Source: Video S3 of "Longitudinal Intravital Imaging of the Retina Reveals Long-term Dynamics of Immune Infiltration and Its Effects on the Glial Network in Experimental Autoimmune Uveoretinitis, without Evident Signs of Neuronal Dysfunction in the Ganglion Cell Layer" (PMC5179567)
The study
The authors image the retina of living, isoflurane-anaesthetised mice through the dilated pupil, repeatedly over weeks, during experimental autoimmune uveoretinitis (EAU), an autoimmune eye inflammation induced by immunisation with an IRBP peptide (1-20). They follow several fluorescently labelled cell types and neuronal calcium.

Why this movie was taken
It is part of the time-lapse series on CD4+ T cells, here at day 28 after immunisation, in the same animal as Video S2 (day 21). Green: eYFP-labelled CD4+ T cells. Blue: autofluorescence, mainly retinol in the retinal pigment epithelium, used for orientation; blood vessels and the optic nerve head do not fluoresce and appear as dark shadows. Single panel, shown as a projection of a volume of about 1,400 × 1,400 × 300 µm (z-step 6 µm). One volume per minute, 20 frames, clock 0 to 19 min. Scale bar 300 µm.

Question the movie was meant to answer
How are CD4+ T cells distributed in the retina at this stage, and do they change position over about 20 min, and if so how far and in which direction relative to the optic nerve head?

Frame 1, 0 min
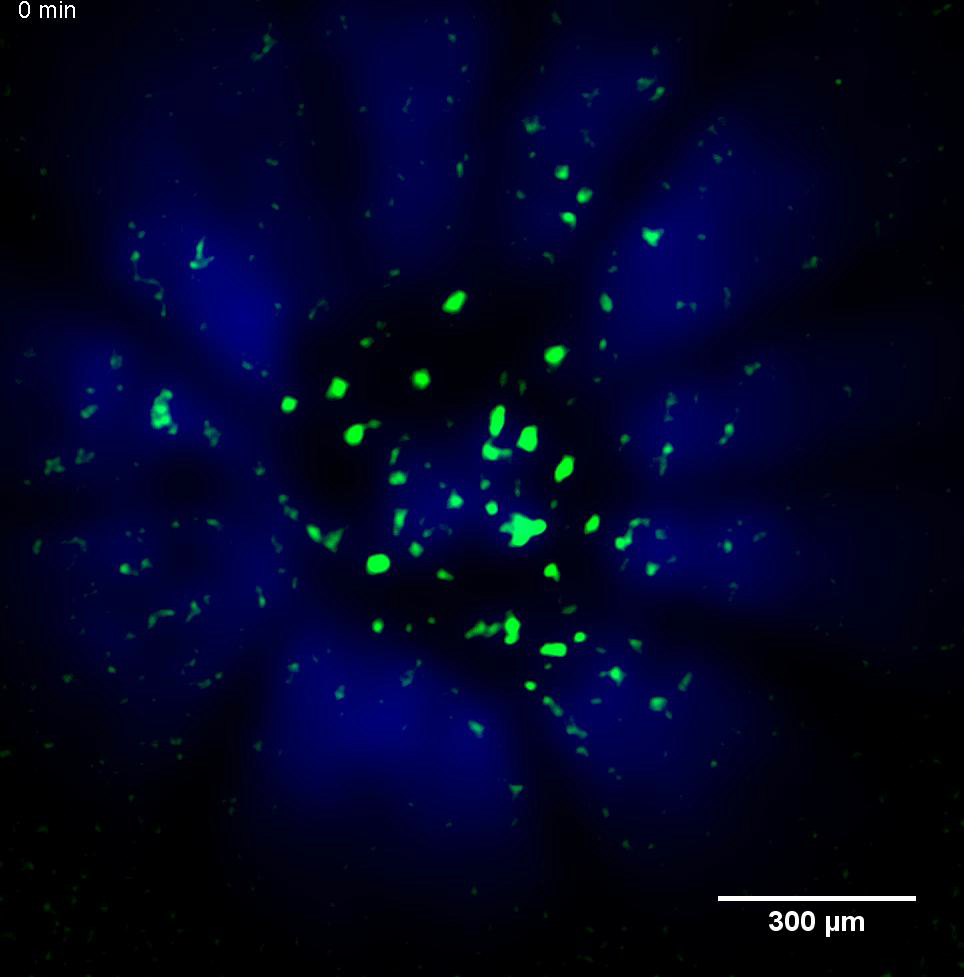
The retina is normally closed to most circulating lymphocytes: tight junctions between vessel endothelial cells and between retinal pigment epithelium (RPE) cells form the blood-retina barrier. In EAU, immunisation primes CD4+ T cells against IRBP, a retinoid-binding protein in the matrix between photoreceptors and RPE. In this model, such cells are known to breach the barrier, be reactivated by local antigen-presenting cells and recruit other leukocytes.

Four weeks after immunisation, many eYFP-labelled CD4+ T cells occupy this retina, so the infiltrate is established. The largest, brightest bodies gather in and around the optic nerve head, the dark centre from which vessels radiate as shadows across the RPE's retinol autofluorescence. Smaller, dimmer bodies are scattered through the surrounding retina, between and along the vessel shadows. Many central bodies span 20-40 µm, more than one lymphocyte, so they are probably tight clusters or single cells enlarged by optical blur. Their brightness may partly reflect depth, which the projection hides. Some peripheral cells are elongated or form short chains, shapes compatible with crawling or with cells lined up along tissue structures.

One frame cannot separate migrating from resident cells. The next 19 minutes test whether they hold position, wander, or move toward or away from the nerve head.

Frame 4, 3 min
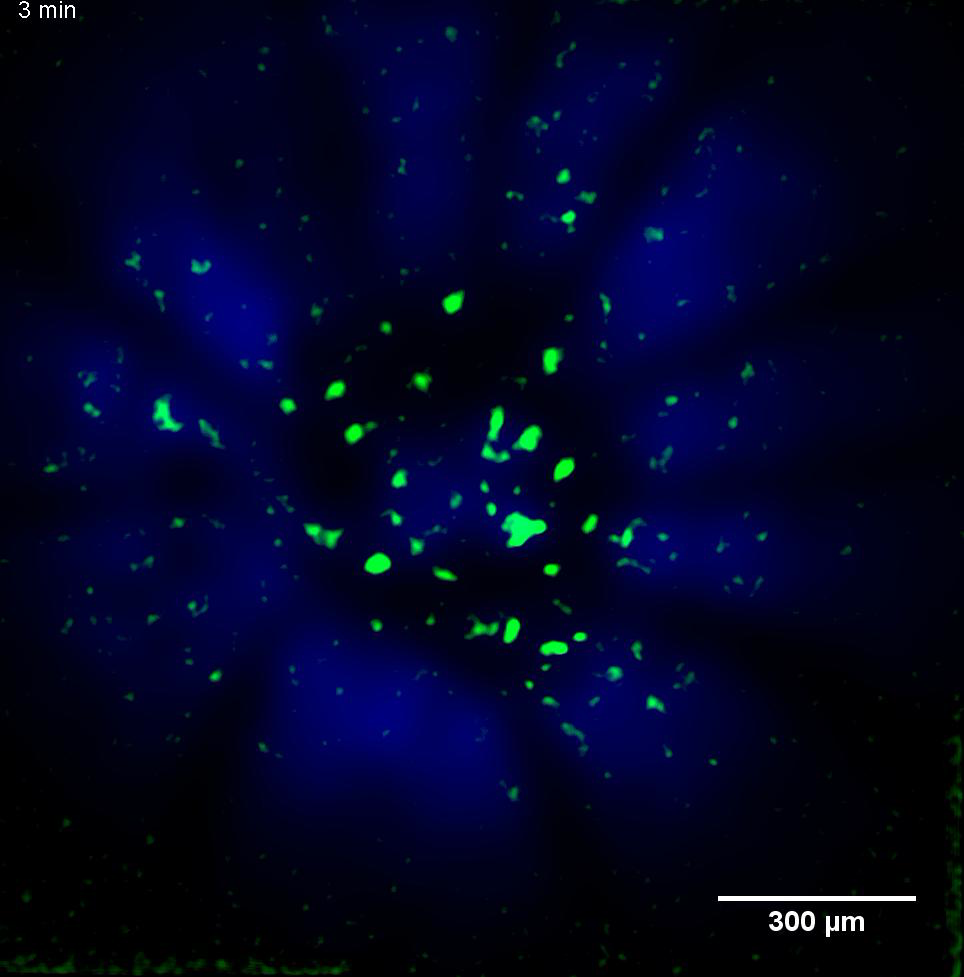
The CD4+ T cells around the optic nerve head are mostly holding their positions. Nearly all the bright central bodies, including the large irregular cluster, stay within a few µm of where they began, and one near the rim shifts by only about 10 µm while becoming more elongated. T cells crawling through lymph node average more than 10 µm per minute [PMC4865483], so these cells are probably arrested or confined, perhaps by adhesion to vessel walls or contact with antigen-presenting cells, neither of which is labelled here.

Staying put does not mean being inert. Lateral to the nerve head, one lobed body becomes angular, and a branched cell farther out loses its long process and rounds up without relocating, suggesting cytoskeletal activity or cells rearranging within a cluster. Fainter peripheral signals come and go between volumes, but about half of those at 0 min have a counterpart within 10 µm at 3 min, against about 4% expected by chance. Many of these cells therefore probably keep their sites while being detected unevenly. The earlier link between elongated shapes and crawling is weakened: no collective movement toward or away from the nerve head is visible yet.

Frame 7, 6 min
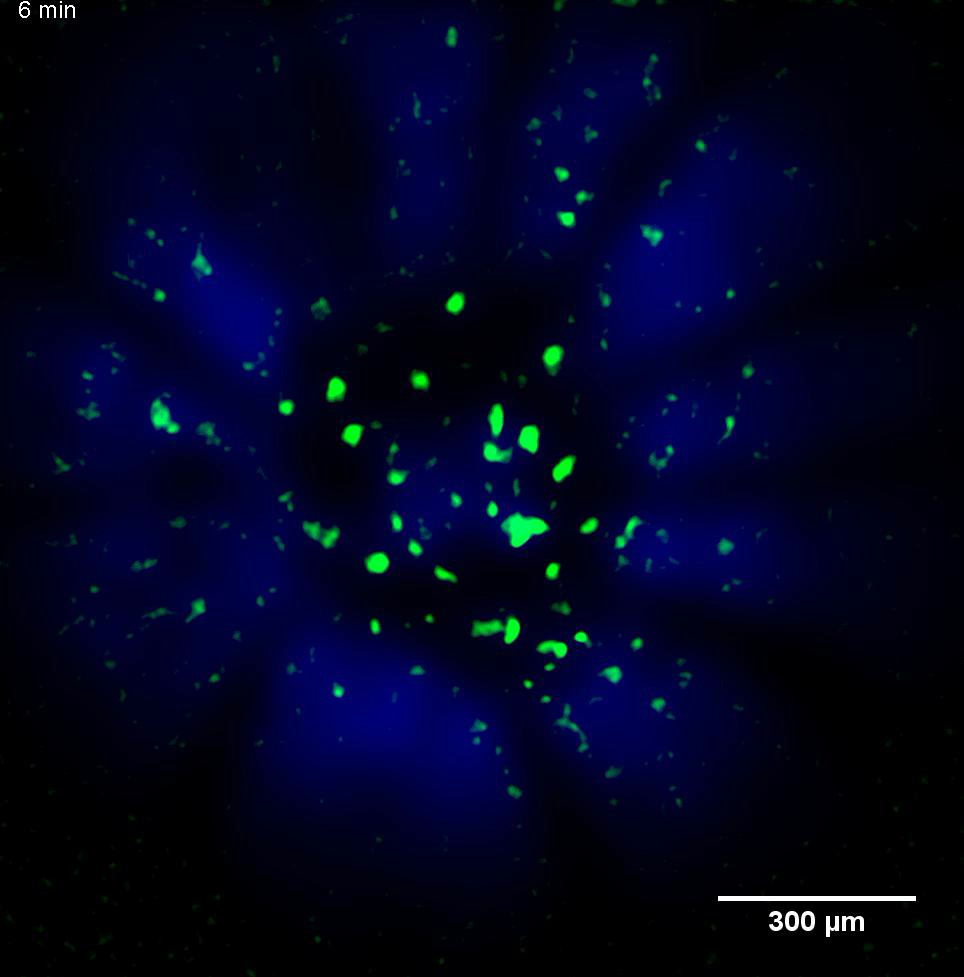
The T cells around the optic nerve head stay anchored for a second three-minute interval, which strengthens the case for arrest or confinement. Most bright bodies, including the large cluster, end within about 5 µm of their earlier positions, and the population shifts together by less than 1 µm.

Bodies at the nerve-head margin change outline instead. One two-lobed body narrows at its waist, resolves into two lobes at 5 min, then appears joined again at 6 min. This supports the idea that some oversized bodies are closely apposed cells; division is unlikely given the rejoining. Beside the lower margin, a rod-shaped body dims and draws out into a beaded strand about 50 µm long at 4 min, then is a compact, bright rod of about 40 µm by 6 min. A T cell may have stretched and shortened, although uneven sampling of a dim cell could look the same. A dim, irregular body nearby becomes more compact and meets its brighter neighbour, a local shift of less than about 10 µm.

Peripheral cells change outline too, and one develops a pointed process while its body stays put. Probably they probe their surroundings. Dim signals still fluctuate, but about half recur at the same sites between 3 and 6 min. There is still no net movement toward or away from the nerve head.

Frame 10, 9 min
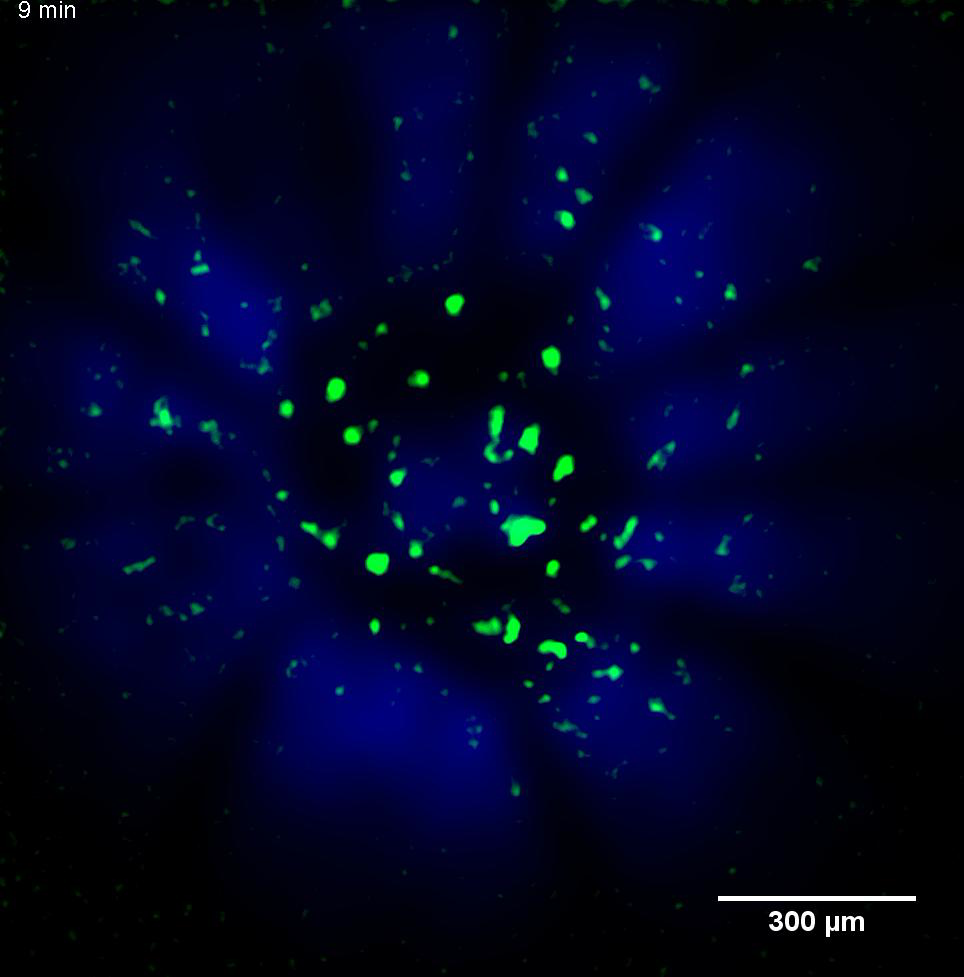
The T cells in and around the optic nerve head remain anchored, now for nine minutes. The brightest bodies, including the large cluster, stay within about 5 µm, whereas cells crawling even at 5 µm per minute could have covered some 15 µm over this interval. Prolonged adhesion or contact with unlabelled partners still fits best.

The clearest activity is again in the rod-shaped body at the lower nerve-head margin. It shortens to under 30 µm and dims by 8 min, then appears at 9 min as a slender, roughly 50 µm strand with a brighter end, much as it did at 4 min. A T cell may be repeatedly stretching and shortening along a vessel or tissue fibre, though two touching cells, a change in depth or uneven sampling would look similar.

The two-lobed body at the margin deepens its waist at 8 min but stays continuous, and is broadly joined at 9 min. It behaves as two cells in lasting contact, with their boundary resolved better in some volumes. Peripheral processes also prove short-lived or inconsistently captured, and no shared drift toward or away from the nerve head appears.

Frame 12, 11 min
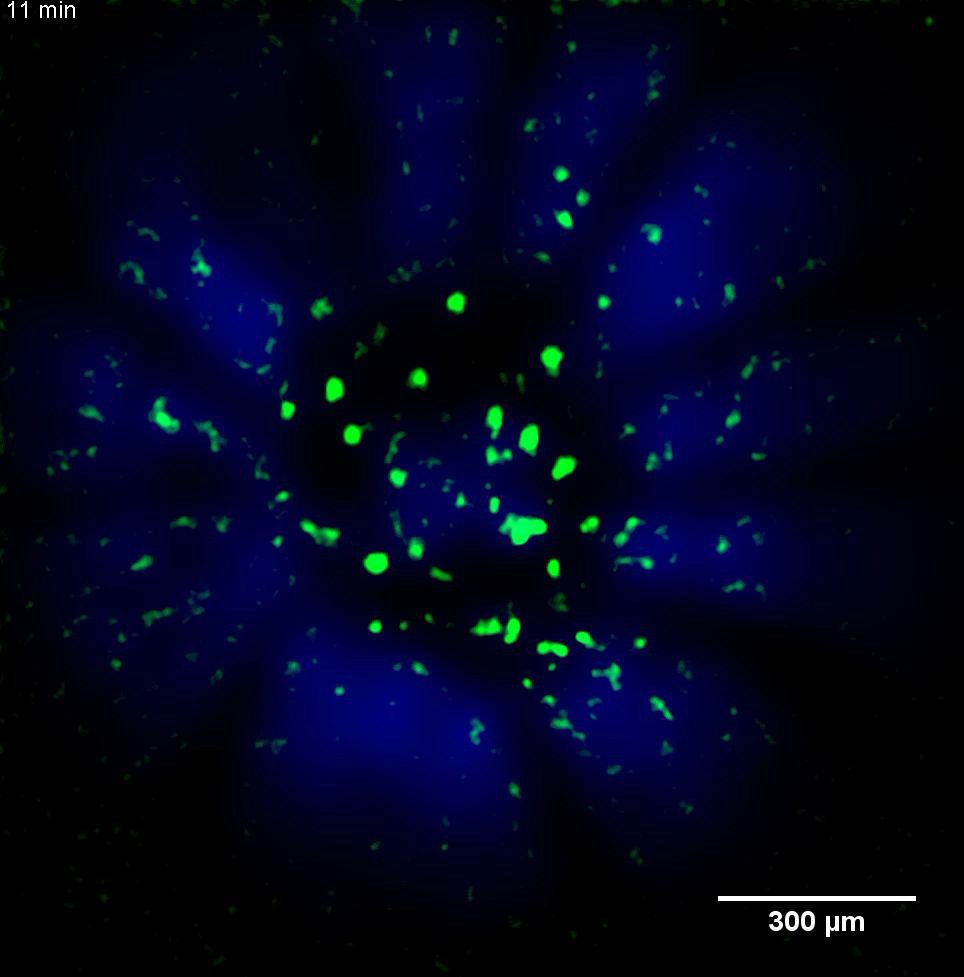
The CD4+ T cells around the optic nerve head are still held in place at 11 min. The large cluster and its rounded neighbours stay within a few µm, so none has made a sustained approach to or departure from the nerve head.

More T cells become detectable without evidence of an influx. From 9 to 10 min the eYFP-positive area beyond the nerve head grows by about a third, across nearly the whole surrounding retina at once, and it stays raised at 11 min. About 83% of these signals lie within 10 µm of sites already occupied during the first nine minutes, against about 11% expected by chance. RPE autofluorescence falls over the same two minutes, so probably the sampled depth or optical quality changed and revealed cells already in place.

The slender strand at the lower margin thickens by 10 min and shortens to about 35 µm by 11 min without leaving its site. Having lengthened and shortened twice, it is probably one T cell extending and retracting, or a dim cell unevenly sampled, rather than two cells drawing apart.

Inside the upper margin, a hooked lower element draws compactly against an elongated body, then appears as a separate two-lobed body. Touching cells may be shifting against each other, whereas the two-lobed pair near the lower margin stays joined throughout.

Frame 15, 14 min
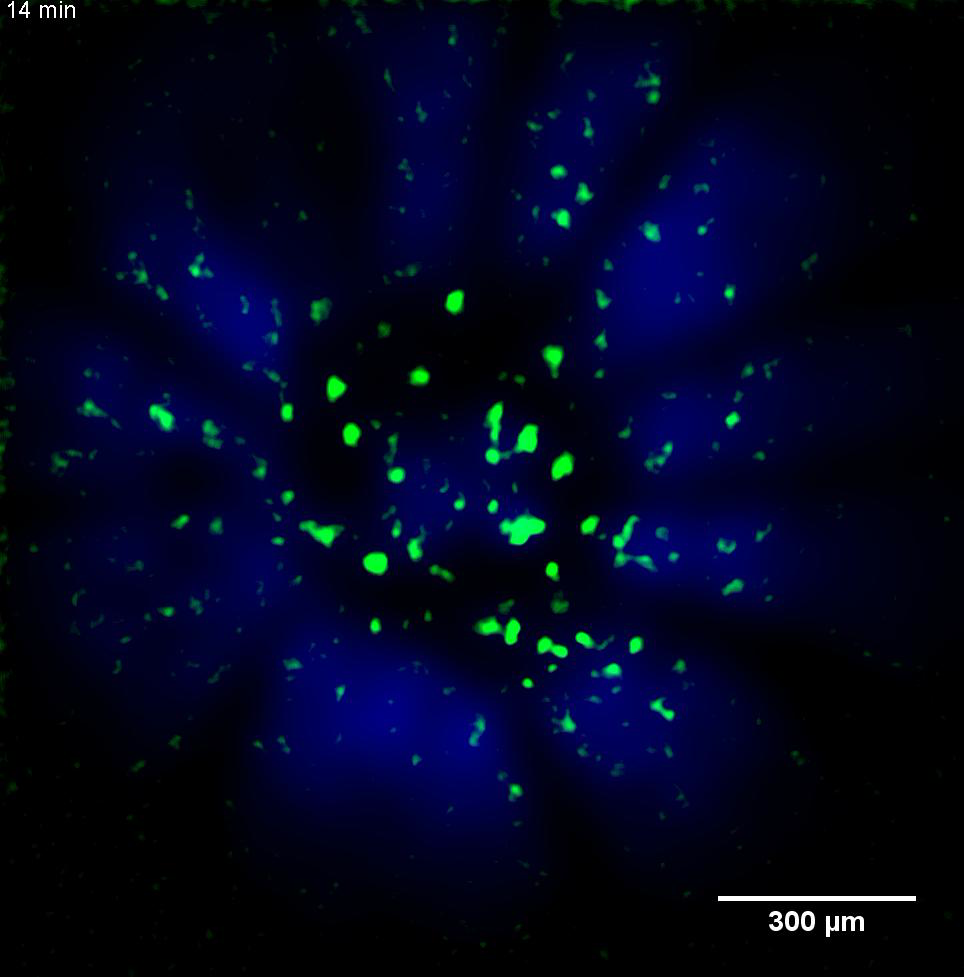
The CD4+ T cells around the optic nerve head remain anchored through 14 min, while their outlines keep changing. One rounded cell inside the nerve-head margin has a short tail at 11 min, appears joined to a curved extension of about 25 µm at 12 min, and is smooth again at 13 min, its body barely moving. A small, dim body of about 15 µm lies beside this cell in most earlier volumes and is separate again at 13 and 14 min. The extension is therefore probably a brief bridge to that persistent neighbour, or two bodies merging in the image, rather than a process pushed into empty tissue.

Outside the lower margin, a body that was rounded at 10 min and branched at 11 min becomes compact again, ending as a bright, rounded form within about 10 µm of its start. This suggests retraction, or cells in contact being resolved differently from volume to volume.

The two-lobed body that looked separate at 11 min is linked to the elongated body above it from 12 min onward, so that separation did not last. By 14 min a faint thread also reaches toward the bright neighbour on its other side. Whether these links are processes or touching cells remains unclear. Shape changes have still produced no net travel toward or away from the nerve head.

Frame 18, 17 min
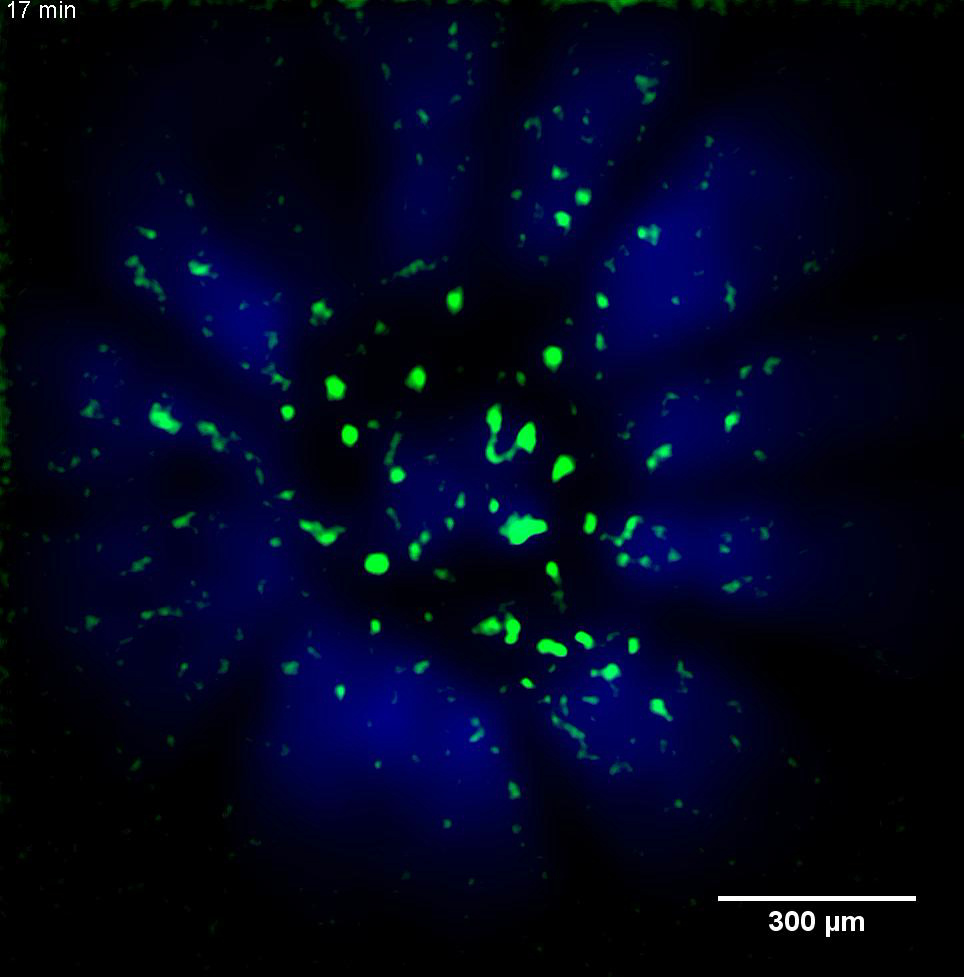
The T cells around the optic nerve head remain anchored at 17 min, while two groups of neighbours appear bridged by thin strands. Inside the upper margin, the rounded lobe below the elongated body flattens by 15 min and spreads sideways. A faint connection to its bright neighbour persists at 15 and 16 min, and by 17 min a continuous U-shaped strand joins the elongated body to that neighbour, which has barely moved. The whole arc measures about 120 µm, with a slender part of roughly 65 µm, far longer than a typical T cell, so it probably includes several cells or processes, perhaps following an unlabelled capillary or fibre. A weaker version of the same bridge was present at 4 min, so this is a stronger or better sampled contact rather than a clearly new one. Projection could also join cells lying at different depths.

Below the large cluster, a small rounded cell puts out a short tail and appears connected by 16-17 min to a dim body beneath it, which thins. Either may be stretching along the same track.

The two-lobed pair near the lower margin stays joined from 15 to 17 min, consistent with lasting contact. No cell shows sustained travel toward or away from the nerve head.

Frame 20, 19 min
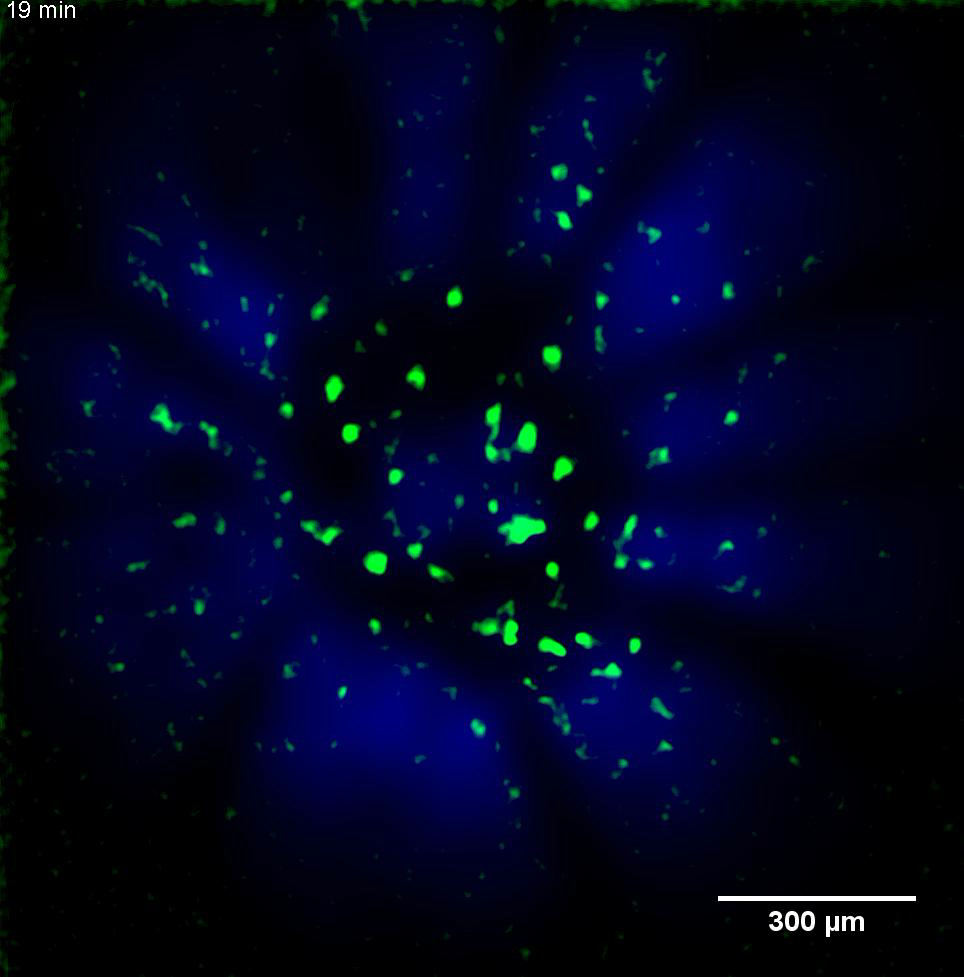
The CD4+ T cells around the optic nerve head end the recording still anchored, while the thin bridges between neighbours prove inconstant. The U-shaped strand loses its span to the bright neighbour at 18 min, but a faint bridge spans the gap again at 19 min. Below the large cluster, the small rounded cell separates from the dim body beneath it and stays put. Processes extending and retracting, or repeated brief contacts, could explain both, as could patchy sampling of dim material.

Over 19 min, a cell crawling steadily at 5 µm per minute would cover about 95 µm. The trackable bright cells show no such travel: after removing a shared drift of about 4 µm, their mean movement along the line to the nerve head is close to zero. They are probably retained by adhesion or contact with unlabelled partners. The dim peripheral signals tell a similar story. Although they flicker, 94% of those present at 0 min have a counterpart within 10 µm in at least one later volume, against 18% expected by chance, so most sites appear to stay occupied. Individual dim cells swapping places, and any cells moving fast in blood, remain untested at one volume per minute.

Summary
In EAU, IRBP-primed CD4+ T cells enter a retina that its vessel and RPE barriers normally close to most lymphocytes. Local antigen presentation is thought to reactivate them and sustain inflammation. At day 28 the infiltrate was already established at 0 min: large, bright T-cell bodies occupied the optic nerve head and its margin, while smaller, dimmer ones lay across the surrounding retina. Through 19 min the trackable bodies stayed within about 10 µm of their starting points, although some changed outline repeatedly. A strand at the lower nerve-head margin reached about 50 µm at 4 min and again at 9 min, shortening each time. A U-shaped bridge between neighbours was strongest at 17 min, absent at 18 min and faintly present again at 19 min. From 10 min about a third more peripheral T-cell signal became visible, mostly at sites already occupied, while RPE autofluorescence fell. That points to a change in sampled depth or optics rather than an influx. The cells are probably held by adhesion or by unlabelled antigen-presenting cells: in other EAU work, adhesion molecules rise on retinal vessels [PMC7893745] and myeloid and CD11c+ cells gather around the nerve head and vessels [PMC4336748]. Their cytoskeleton may remain active, but depth changes and patchy sampling could mimic much of the remodelling.

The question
The movie answers most of it. The 0 min frame shows the distribution: the brightest T cells concentrate at the optic nerve head, with dimmer cells around it, many between the vessel shadows. From 0 to 19 min, most trackable bodies shift by no more than about 10 µm, including about 4 µm of shared drift. Their mean movement relative to the nerve head is close to zero (0.2 ± 3.9 µm, 34 bodies). A trio of brighter cells in the surrounding retina also holds its place. For these cells the answer is clear. The dim peripheral cells flicker, yet about half have a counterpart within 10 µm from one volume to the next and even ten minutes later, against about 3% by chance, so steady crawling is unlikely for most of them. It stays open for individual dim cells that could exchange places, for movement in depth, which the projection hides, and for fast intravascular cells.

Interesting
1. T cells stay anchored while their outlines change. The hooked body inside the upper margin repeatedly joins and parts from its neighbours without any of them leaving. This could be antigen scanning or stable contact. I am confident of the anchoring, much less of the remodelling, because the same links come and go between single volumes. Faster imaging with labelled antigen-presenting cells and a T-cell calcium reporter, with or without MHC-II or LFA-1 blockade, would test it.

2. The irregular body in the nerve head is roughly 60 µm across and persists throughout, so it is probably a multicellular cluster, perhaps a local reactivation site. Confidence is moderate, because blur and overlapping depths enlarge it. A nuclear label, finer z-steps and matched histology could count its cells.

3. Several bodies form a row running outward from the lower nerve-head margin beside a vessel shadow, recognisable from 0 to 19 min. They may occupy a perivascular niche. Confidence is low, since vessels are unlabelled. Intravenous fluorescent dextran and basement-membrane staining would show whether they sit inside, around or outside a vessel.

